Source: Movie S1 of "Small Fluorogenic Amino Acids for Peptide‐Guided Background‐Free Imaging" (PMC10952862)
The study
The authors make small fluorescent benzodiazole amino acids, build them into short peptides, and test these as probes for fluorescence microscopy, including peptide-PAINT, a super-resolution method designed around short-lived contacts between a labelled peptide and its target.

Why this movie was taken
It follows one synaptosome prepared from the brain of mice whose endogenous PSD95, a postsynaptic scaffold protein, is fused to HaloTag. The synaptosome was incubated with a peptide carrying a benzoselenadiazole amino acid: peptide 15 (KQTSV sequence, dye at the N-terminal end) if this is S1, or peptide 16 (SSIESDV sequence, dye replacing isoleucine) if S2. Both sequences were chosen as binders of PSD95 PDZ domains. The single greyscale panel is taken to be peptide fluorescence; brighter means more signal. The field is only 28 by 26 pixels. No clock or scale bar is known; the frame interval is not given.

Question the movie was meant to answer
How does the peptide's fluorescence in a single synaptosome behave over time, and where in the field does it appear?

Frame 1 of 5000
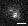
A synaptosome is a pinched-off, resealed nerve terminal that often keeps a patch of postsynaptic membrane attached. Beneath that membrane lies the postsynaptic density, where PSD95 links glutamate receptors to other scaffold proteins. Its PDZ domains grip the C-terminal tails of partner proteins, and the peptide, ending in a similar motif, should compete for the same grooves. Short PDZ ligands typically bind with micromolar affinity and let go quickly, so individual peptides should come and go, each producing a brief flash if the dye is bright enough while held; benzodiazole-type dyes often brighten in less polar surroundings. PSD95 carries HaloTag in these mice, but this panel probably reports peptide, not PSD95 directly.

At the start, peptide signal is already concentrated in one compact, uneven patch near the middle of the particle, with a weaker separate spot beside it and a faint haze around both. The patch probably marks a site where several peptides are held or repeatedly exchange, which would suit a PSD95 cluster, but peptide lodged in membrane, bound to other PDZ proteins or trapped nonspecifically could look the same. At this coarse sampling the fine shape within it cannot be read as structure. One frame cannot separate lasting from transient binding; the test is whether signal flickers and returns to the same place.

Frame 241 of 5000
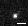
Peptide signal in the synaptosome is intermittent rather than steady, and the opening pool is lost almost at once. The patch has gone by frame 10, while the haze fades over roughly the first 50 frames, probably as peptide gathered before illumination bleaches or its dye enters dark states.

Separate visits follow. A two-part signal lights up just beyond the opening patch at frame 28, a spot close to the opening side spot at frame 118, others in a third area at frames 163 and 190, and a dim one at the patch's own place at frame 226. The current frame brings a compact, much brighter spot to that same place.

Returns like these are what fixed sites visited by exchanging peptides would give: a PDZ groove holds one briefly, the peptide leaves or its dye bleaches, and another arrives from solution. The bright spot could be one well-exposed molecule or several at once. A trapped dye that blinks would also reappear in place, and other PDZ proteins or membrane could host these sites.

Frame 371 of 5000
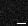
The bright binding event at the opening patch's place is short-lived. It is lit at frames 244 and 253 without moving, collapses by frame 262 to a dimmer signal about one spot width to the side, and is gone by frame 271, so the bright state lasted fewer than 27 frames. The peptide probably dissociated, or its dye bleached or went dark; the dim remainder could be a second peptide on a neighbouring site.

Fainter visits follow farther out, two of them at nearly the same place (frames 280 and 352) with darkness between. At frame 361 the synaptosome takes up peptide strongly again: one signal lies within a spot width of the opening patch and a weaker one just over a spot width from it, and by the current frame both are gone.

Such short visits separated by darkness argue against a steadily filled PSD95 pool. Exchange among several PDZ sites explains two lit at once more easily than one blinking dye does, though two trapped dyes remain possible.

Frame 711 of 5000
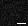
The synaptosome captures peptide at several places at once, twice, in this interval. At frame 379 a strong signal lights up at the opening side spot, with two weaker ones elsewhere; at frame 505 a strong pair lies to one side and a third close to the opening patch. Each group is gone nine frames later. Weaker, spread-out signals appear near the centre at frames 595 and 667, as loosely held, moving or out-of-focus peptide would look.

The separate spots lie at least a spot width apart, so they need several emitters. That suits peptides exchanging among more than one cluster of PDZ sites, or membrane sites spread over the particle; one blinking dye cannot explain it.

Outside the central region a different pattern appears. One place near the field's edge is bright at frame 685, dark at 694 and bright again at 703, after weaker flickers there since about frame 631. This is probably a peptide stuck to glass or debris whose dye blinks, or a sticky spot refilled quickly, and it shows that return to one place alone does not prove PDZ binding.

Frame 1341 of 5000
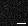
The synaptosome keeps taking up peptide at many places. Strong signals appear beyond the centre at frames 748 and 964, and on another side of it at frame 1018; at frame 1131 a strong, compact one lights up near the opening side spot, close to where a dim visit occurred at frame 816. The frame 1131 signal is gone by frame 1144, when only a weaker spot lies elsewhere. Late in the interval, at frame 1324, a compact spot appears at the opening patch's own place, more than a spot width from the frame 1131 event.

Bright visits this late, at places several spot widths apart, are what peptide arriving from solution would give, since a fixed stock of bound dye should mostly bleach. Many retained dyes waking in turn remain possible. The spread is wide for one PSD95 nanocluster, typically about 130 nm (PMC11697326) and so smaller than a single blurred spot; several clusters, or other sites on the membrane, fit better.

The difference in strength probably reflects how long a peptide stayed within the exposure, or how many were bound. The current frame is dark.

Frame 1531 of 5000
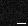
The synaptosome takes up peptide again at the opening patch's place, then elsewhere. At frame 1351 a compact signal lights up within half a spot width of the frame 1324 visit, with the place dark at frames 1333 and 1342 between. A broader signal lies on another side of the centre at frame 1441, and a tight, bright spot appears between those two places at frame 1513. Each is dark in the samples nine frames before and after, so each lasted fewer than 18 frames.

Two visits to one place so close together could be one peptide released and recaptured by neighbouring PDZ grooves, two peptides in succession, or one trapped dye that blinked. The compact spots suit peptide held still and in focus.

Farther out, weak signals at frames 1360 and 1404 share roughly one place, probably peptide on glass or another particle, and a dim spot appears at frame 1499. The particle's sites are therefore mostly dark but not silent, and the outlying returns show that nonspecific places can be revisited too. The current frame is empty.

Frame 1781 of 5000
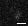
The synaptosome makes only weak contacts with peptide for most of this interval. A dim, uneven signal near the opening side spot at frame 1614 coincides with a brighter one at the field's edge, too far away to be the same molecule, which may be stuck to glass or another particle. Faint, spread-out signals follow at frames 1648 and 1693.

The main event comes just before the end. At frame 1774 a broad, moderately bright signal covers the opening patch's place, with a weaker arm reaching well beyond it. In the current frame only a dim, elongated remainder is left at that place, and the arm has faded. Peptide was therefore being lost when this frame was taken, as several peptides releasing or bleaching in turn would give.

The breadth of the signal suits peptides on several PDZ sites, or loosely held and out-of-focus peptide on membrane, better than one molecule in one groove. The ring-like gaps in the remainder are probably compression, not a ring of PSD95.

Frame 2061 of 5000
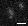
The synaptosome loses the frame 1781 remainder by frame 1792, then takes up peptide in a series of modest visits. Broad signals lie close to the centre at frame 1837 and beside it at frame 1846, another beyond it at frame 1936, and a separated pair at frame 1954. None reaches the strength of the earlier bright events. In the current frame three signals are lit together: an elongated patch at the opening side spot's place, a weaker, rounder spot just beyond it, and a third well away.

The two near the centre could be peptides on separate groups of PDZ sites, or on neighbouring sites of another kind. The distant one probably marks peptide on glass or another particle.

Three at once, as at frames 379 and 505, is more than rare, independent visits would usually give. A brief rise in peptide supply could link them. Brighter illumination is less likely, since the emptiest parts of the field barely brighten. Compression that smooths away weak signals in other frames could also contribute, so dark stretches may overstate how empty the sites are.

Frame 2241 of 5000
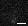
The synaptosome takes up peptide intensely for a moment near its margin. At frame 2197 a compact, saturated peptide signal lights up about three spot widths from the opening patch; it is absent or very weak at frame 2188 and gone at frame 2206, so it lasted fewer than 18 frames. Nothing this strong has come since the first quarter of the recording, and the rest of the field does not brighten with it. One or more peptides held through much of the exposure would give this; saturation hides how many, and a small aggregate touching membrane would look similar.

The three signals of frame 2061 are gone by the next sampled frame. At frame 2151 a dim, branched signal overlaps the rounder of them, with an arm toward the centre. Return after a dark gap suggests a second local site, perhaps another group of PDZ grooves, though a blinking dye stuck there would also fit.

Around frame 2211 a weak, mottled rise spreads across much of the field, better explained by unbound or out-of-focus peptide, or compression, than by PSD95 binding. The current frame's weak outlying patch is only tentative.

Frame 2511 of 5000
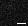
The synaptosome holds peptide strongly again, for longer than in most earlier visits. An intense, compact signal is present at frames 2359, 2368 and 2377 in the same place and absent at frames 2350 and 2386, so if unbroken it lasted between 18 and 36 frames. It lies about two spot widths from the opening patch, in the third area visited early on, so it is a different site from that patch. Weaker signals join it farther out at frame 2368 only.

A position that does not move suits one or more peptides held at a fixed site, perhaps neighbouring PDZ grooves in a PSD95 cluster. A stuck aggregate could look similar, and the signal saturates, so molecules cannot be counted. At frame 2503 a weaker spot returns within half a spot width of the same place, as renewed binding or a blinking retained dye would give.

Earlier, at frame 2269, an equally intense signal flashed far out near the field's corner. It is probably peptide on glass or another particle, so brightness alone does not mark a PSD95 site. The current frame is dark.

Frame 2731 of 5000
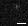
The synaptosome takes up peptide in one of its most active spells so far. At frame 2602 three separate signals are lit, the outermost still present at frame 2611. At frame 2629 an intense, saturated signal lies within a spot width of the opening patch, with frames 2620 and 2638 dark there. Broad, bright signals then cover the centre at frames 2683 and 2701, and a modest spot is left beyond it in the current frame.

The intense event suits one or more peptides held through much of the exposure. The broad ones, each several spot widths across, need several emitters or loosely held, out-of-focus peptide; many PDZ sites filling together would fit, and so would a small aggregate or peptide spread over membrane.

Well away from the particle, a mottled patch at frame 2658 grows into an intense, compact spot at frames 2665 and 2674 and is gone by frame 2683. It stays in place, so it is probably peptide or an aggregate stuck to glass or debris for fewer than 36 frames. Long, bright holding is therefore not unique to the synaptosome.

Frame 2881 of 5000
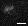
The synaptosome picks up peptide in a burst after another quiet spell. The frame 2731 spot is gone by the next sampled frame, and nothing clear follows until frame 2854, when a signal appears at the opening patch's place, with a weaker one where the bright frame 2376 event lay. Both are renewed visits to earlier places, which favours fixed sites, although chance overlap is likely in so small and often visited a region. At frame 2863 a single signal remains, shifted by about one spot width. By the current frame it too is dark, and a broad, two-lobed signal lies on the other side of the centre.

Each site emptied while another filled, so these are probably separate short contacts, as exchange among several groups of PDZ grooves would allow. One retained dye blinking in place cannot explain the set. However, the current signal is wide and lies well off the centre, which suits loosely held, moving or out-of-focus peptide at least as well as a compact PSD95 cluster. A drifting aggregate or small membrane fragment could also link the patterns.

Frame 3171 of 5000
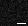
The synaptosome takes up peptide intensely at the opening patch's place. At frame 2989 a saturated, compact signal lies within half a spot width of that patch, with the place dark at frames 2980 and 2998, so it lasted fewer than 18 frames. Strong emission there, this long after the opening pool was lost, fits peptide arriving from solution, though a dark dye could have reawakened.

At frame 3026 two compact signals light up together, the stronger close to the opening side spot, where a dim one was already present at frame 3016, and the other more than a spot width farther out. The dark gap makes two emitters, or two small groups, likelier than one moving peptide. Both are gone by the next sample, and the outer place is weakly lit again at frame 3061. They could sit on separate PSD95 clusters, or one could be held by other proteins, membrane or glass.

Weaker signals at frames 3052, 3088 and 3115 lie around the place of the frame 2376 event. Such scatter suits repeated brief contacts there. The current frame is dark.

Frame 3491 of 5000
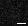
The synaptosome makes only weak, infrequent contacts with peptide in this interval. At frame 3178 three dim signals are lit together across the particle, the middle one near the opening side spot. Dim spots follow on one side at frames 3196 and 3268, the latter close to a lobe of the frame 2881 signal, and one at the particle's edge at frame 3484. Each is gone in the next sampled frame, and none approaches the bright events before it. A compact spot far out at frame 3304 falls on the place of the frame 2269 flash, probably a sticky spot on glass or another particle.

A quiet spell like this is expected if short PDZ contacts are rare at this peptide supply, and weak signals suit peptide held for only part of an exposure or loosely held on membrane. It could also mean that bleaching has begun to deplete the fluorescent peptide, or that light has damaged the sites. The dim visits show that some binding and some fluorescent peptide remain; whether strong uptake can still occur is not yet visible.

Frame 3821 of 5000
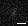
The synaptosome takes up peptide strongly again after nearly 200 frames with nothing clear, so neither bleaching nor light damage has exhausted its binding capacity. At frame 3682 a bright signal lies at the opening side spot's place, with a weaker, separate one about two spot widths away; both are gone nine frames later.

A run of weaker visits follows. A compact spot appears at the opening patch's place at frame 3766, and by frames 3772, 3781 and 3790 dim signals lie at successive nearby places. At frame 3808 several are lit on one side, reaching the field's edge, and in the current frame a weak, elongated signal covers the centre.

The frame 3766 to 3790 sequence could be separate peptides on neighbouring PDZ sites, one peptide released and recaptured nearby, or a small fragment or loosely held peptide moving over membrane; the unsampled frames between leave this open. The current signal may be loosely held or partly exposed peptide, and its curved end is too faint to read as structure. Sticky membrane or blinking retained dyes remain alternatives to PSD95.

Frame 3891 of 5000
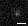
The synaptosome loses the weak central peptide signal within 12 frames, stays quiet, then takes up peptide beside the centre in the current frame. The new signal is brighter, with a compact peak and a dim extension; its straight edge comes from compression, not a membrane boundary. It lies about a spot width from the frame 3821 peak, as another short visit to a nearby group of PDZ grooves would, although sticky membrane or a reawakened dye would also fit.

Meanwhile, a modest patch farther from the centre appears only at frame 3868 and is dark nine frames before and after, so if unbroken it lasted fewer than 18 frames. Bleaching or diffusion could end it as well as release. It lies within half a spot width of the intense frame 2197 event, so it may be a renewed visit to a site on the particle's margin, or peptide held loosely on glass there. The faint spot near the centre at frame 3879 is only a tentative visit.

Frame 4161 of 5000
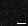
The synaptosome makes modest, scattered contacts with peptide here. The frame 3891 signal has gone by frame 3898, when a signal of similar strength lies about one spot width away, nearer the centre, alongside a bright one at the field's edge; by the next sample both are dark. At frame 4060 three separate signals are lit around the particle, one of them again near the frame 3891 place. A rounded signal lies close to the centre at frame 4105, and a dimmer one toward the opening side spot at frame 4116. The current frame is dark.

These may be peptides briefly touching several groups of PDZ grooves, but their moderate, often spread-out form suits moving, out-of-focus or loosely held peptide at least as well. Three separated signals need several emitters, so one blinking dye cannot explain them, though several retained dyes could.

The edge signal returns weakly at frame 4033 at nearly the same place, so it is probably peptide stuck to glass or a neighbouring particle. The streak well off the centre at frame 3981 is less certain.

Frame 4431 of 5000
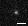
The synaptosome can still capture peptide almost nine-tenths of the way through the recording. A modest signal lies at the opening patch's place at frame 4267, after fainter, tentative ones nearby, and then the particle stays near background for about 160 frames apart from one dim spot. In the current frame a compact, clearly brighter peptide signal appears about one spot width from that place, while the rest of the field does not brighten.

The tight, rounded form suits a peptide held still and in focus for much of an exposure, as a PDZ groove in a PSD95 cluster would hold it, better than one drifting past. It may also be a few peptides on neighbouring grooves. So late a capture fits a continuing supply from solution more readily than a fixed, bleaching stock, but a reawakened dye or sticky membrane is not excluded. The site was dark at frame 4420, so the signal arose within about ten frames.

Outlying signals at frames 4177 and 4258 are probably peptide on glass or other membrane, the first at a place already visited.

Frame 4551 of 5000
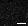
The synaptosome loses the compact peptide signal of frame 4431 within nine frames, then takes up peptide at other places. Frames 4420 and 4438 are dark there, so that bright state lasted fewer than 18 frames. At frame 4451 a dimmer, broader signal appears about one spot width away, at the opening patch's place. Because darkness separates the two, they are distinct events rather than one occupancy fading in steps. By frame 4456 it has gone, and a rounded spot of similar strength lies more than two spot widths off, followed at frame 4465 by a faint one between. Nothing clear returns through the current frame.

Three places lit in turn within about 30 frames suit separate short contacts, as peptides exchanging among several groups of PDZ grooves would give, or one peptide released and recaptured. A drifting membrane fragment, or retained dyes blinking in turn, would also fit. The streaks in the frame 4451 signal are probably compression, not scaffold structure.

A weak glow at the field's edge around frame 4471 is at most loosely held peptide, too far away to belong to this cluster.

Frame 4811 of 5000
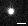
The synaptosome captures peptide intensely near its opening side spot. The place is dark at frame 4789, holds a bright, compact signal at frame 4798, and in the current frame carries a saturated one with roughly three times the total signal and a clearly wider outline. The rest of the field stays dark, so the cause is local and not a rise in illumination.

This growth within about ten frames suggests that more peptide joined what was already held, perhaps filling several PDZ grooves in a dense PSD95 cluster. One emitter whose exposure was only partly covered at first could also brighten, but would not readily widen so much, even allowing for saturation. A peptide aggregate sticking to membrane or coming into focus would look similar.

The particle was active before this too. Compact or broad signals appear at frames 4609, 4627, 4645 and 4654, the strongest at frame 4645 on one side, and the frame 4654 group includes one at the opening patch's place. So much activity near the end fits continued arrival of peptide from solution, though long-dark dyes could reawaken.

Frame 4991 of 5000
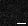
The synaptosome loses the intense peptide signal of frame 4811 within about ten frames: the place is dark at frame 4816. With frame 4789 also dark, an unbroken bright state lasted fewer than 27 frames. Several peptides probably left, bleached or went dark; an aggregate would have had to detach or move on. So complete a loss argues against lasting, stable accumulation, but does not measure PDZ release.

Peptide then appears at several other places. At frame 4871 a bright peak within a broad haze lies closer to the centre and is gone nine frames later. A compact spot appears near the centre at frame 4915, another farther out at frame 4924, and dimmer ones on opposite sides of the particle at frames 4961 and 4969. The current frame is empty. The compact ones could be brief binding; the haze is better explained by loosely held or out-of-focus peptide.

The synaptosome thus ends as it behaved throughout, each place mostly dark, with short visits scattered over the particle. That suits transient PDZ contacts, but without a PSD95 reference or a blocked-groove control, sticky membrane and blinking dye remain possible.

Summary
A synaptosome is a resealed nerve terminal that often keeps a patch of postsynaptic density, where PSD95 gathers receptors and scaffold proteins. PSD95's PDZ domains hold the C-terminal tails of partner proteins. The peptide mimics such a tail, and short PDZ ligands usually bind weakly and let go quickly; one PDZ-peptide pair used for similar imaging has low-micromolar affinity and holds for about 0.16 s (PMC13489223).

At frame 1 the synaptosome already carries a compact peptide patch, a weaker side spot and a haze. The patch is gone by frame 10 and the haze fades over about 50 frames, probably because gathered peptide bleached or left. Short visits then continue to the end, and about a quarter of evenly sampled frames show a clear signal somewhere in the field. The strongest in or beside the particle are at frames 244 to 253, 2197, 2359 to 2377, 2629, 2989 and 4798 to 4811, with others at 361, 379, 505, 748, 964, 1018, 1131, 3682, 4645 and 4871. Quiet spells, such as about frames 3171 to 3680, end with renewed uptake. After the initial loss visits do not become clearly rarer, which suits peptide still arriving from solution, although retained dye could reawaken.

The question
The movie answers this largely for timing and place, not for target. Peptide fluorescence is intermittent, with no steady filling. Most signals are dark nine frames before and after, so they lasted fewer than 18 frames; some strong ones lasted longer, between 18 and 36 frames at 2359 to 2377 and fewer than 27 at 4811. These are visible times, which bleaching or blinking can shorten, and with no frame interval they cannot become seconds.

Signals concentrate in a region several spot widths across. The opening patch's place is revisited repeatedly (frames 226, 244, 1324, 1351, 1774, 2989, 4267, 4451), but strong events also fall at the side spot, in a third area and well outside. This suits transient, repeated binding. It does not show that PSD95 is the target, because there is no PSD95 reference or blocked-groove control, and intense outlying signals (frames 2269 and 2665 to 2674) show that peptide can also light up away from the particle. Which of the two peptides was used is not settled: a separate recording carries the file number s001, so this may be Movie S2, peptide 16.

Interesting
First, the signal present at frame 1 disappears early and is not rebuilt to the same pattern. Some peptide may have been held longer before imaging, then bleached. Confidence is high for the loss, low for the cause. In the paper's other recording bright flashes stop in the last sixth, as if peptide or sites had run out; here they do not. Pausing illumination, with and without fresh peptide, would separate bleaching from exchange.

Second, visits differ greatly in strength, and at frames 4798 to 4811 the signal roughly trebles and widens within about ten frames. Several neighbouring grooves may fill together, or an aggregate may land. The contrast is clear, but its meaning is uncertain. Unsaturated, faster imaging could look for brightness steps, and lower peptide concentration or filtering could test for aggregates.

Third, signals light up together more often than independent visits would (frames 379, 505, 2061, 2602, 4060), and the visited region is wider than one PSD95 nanocluster, about 130 nm (PMC11697326), would look. Several clusters may lie in the particle, but places within the region are only weakly preferred, and sticky membrane or changing peptide supply could also explain this, so confidence is low. A HaloTag ligand label and a non-binding or competitor peptide would test it.

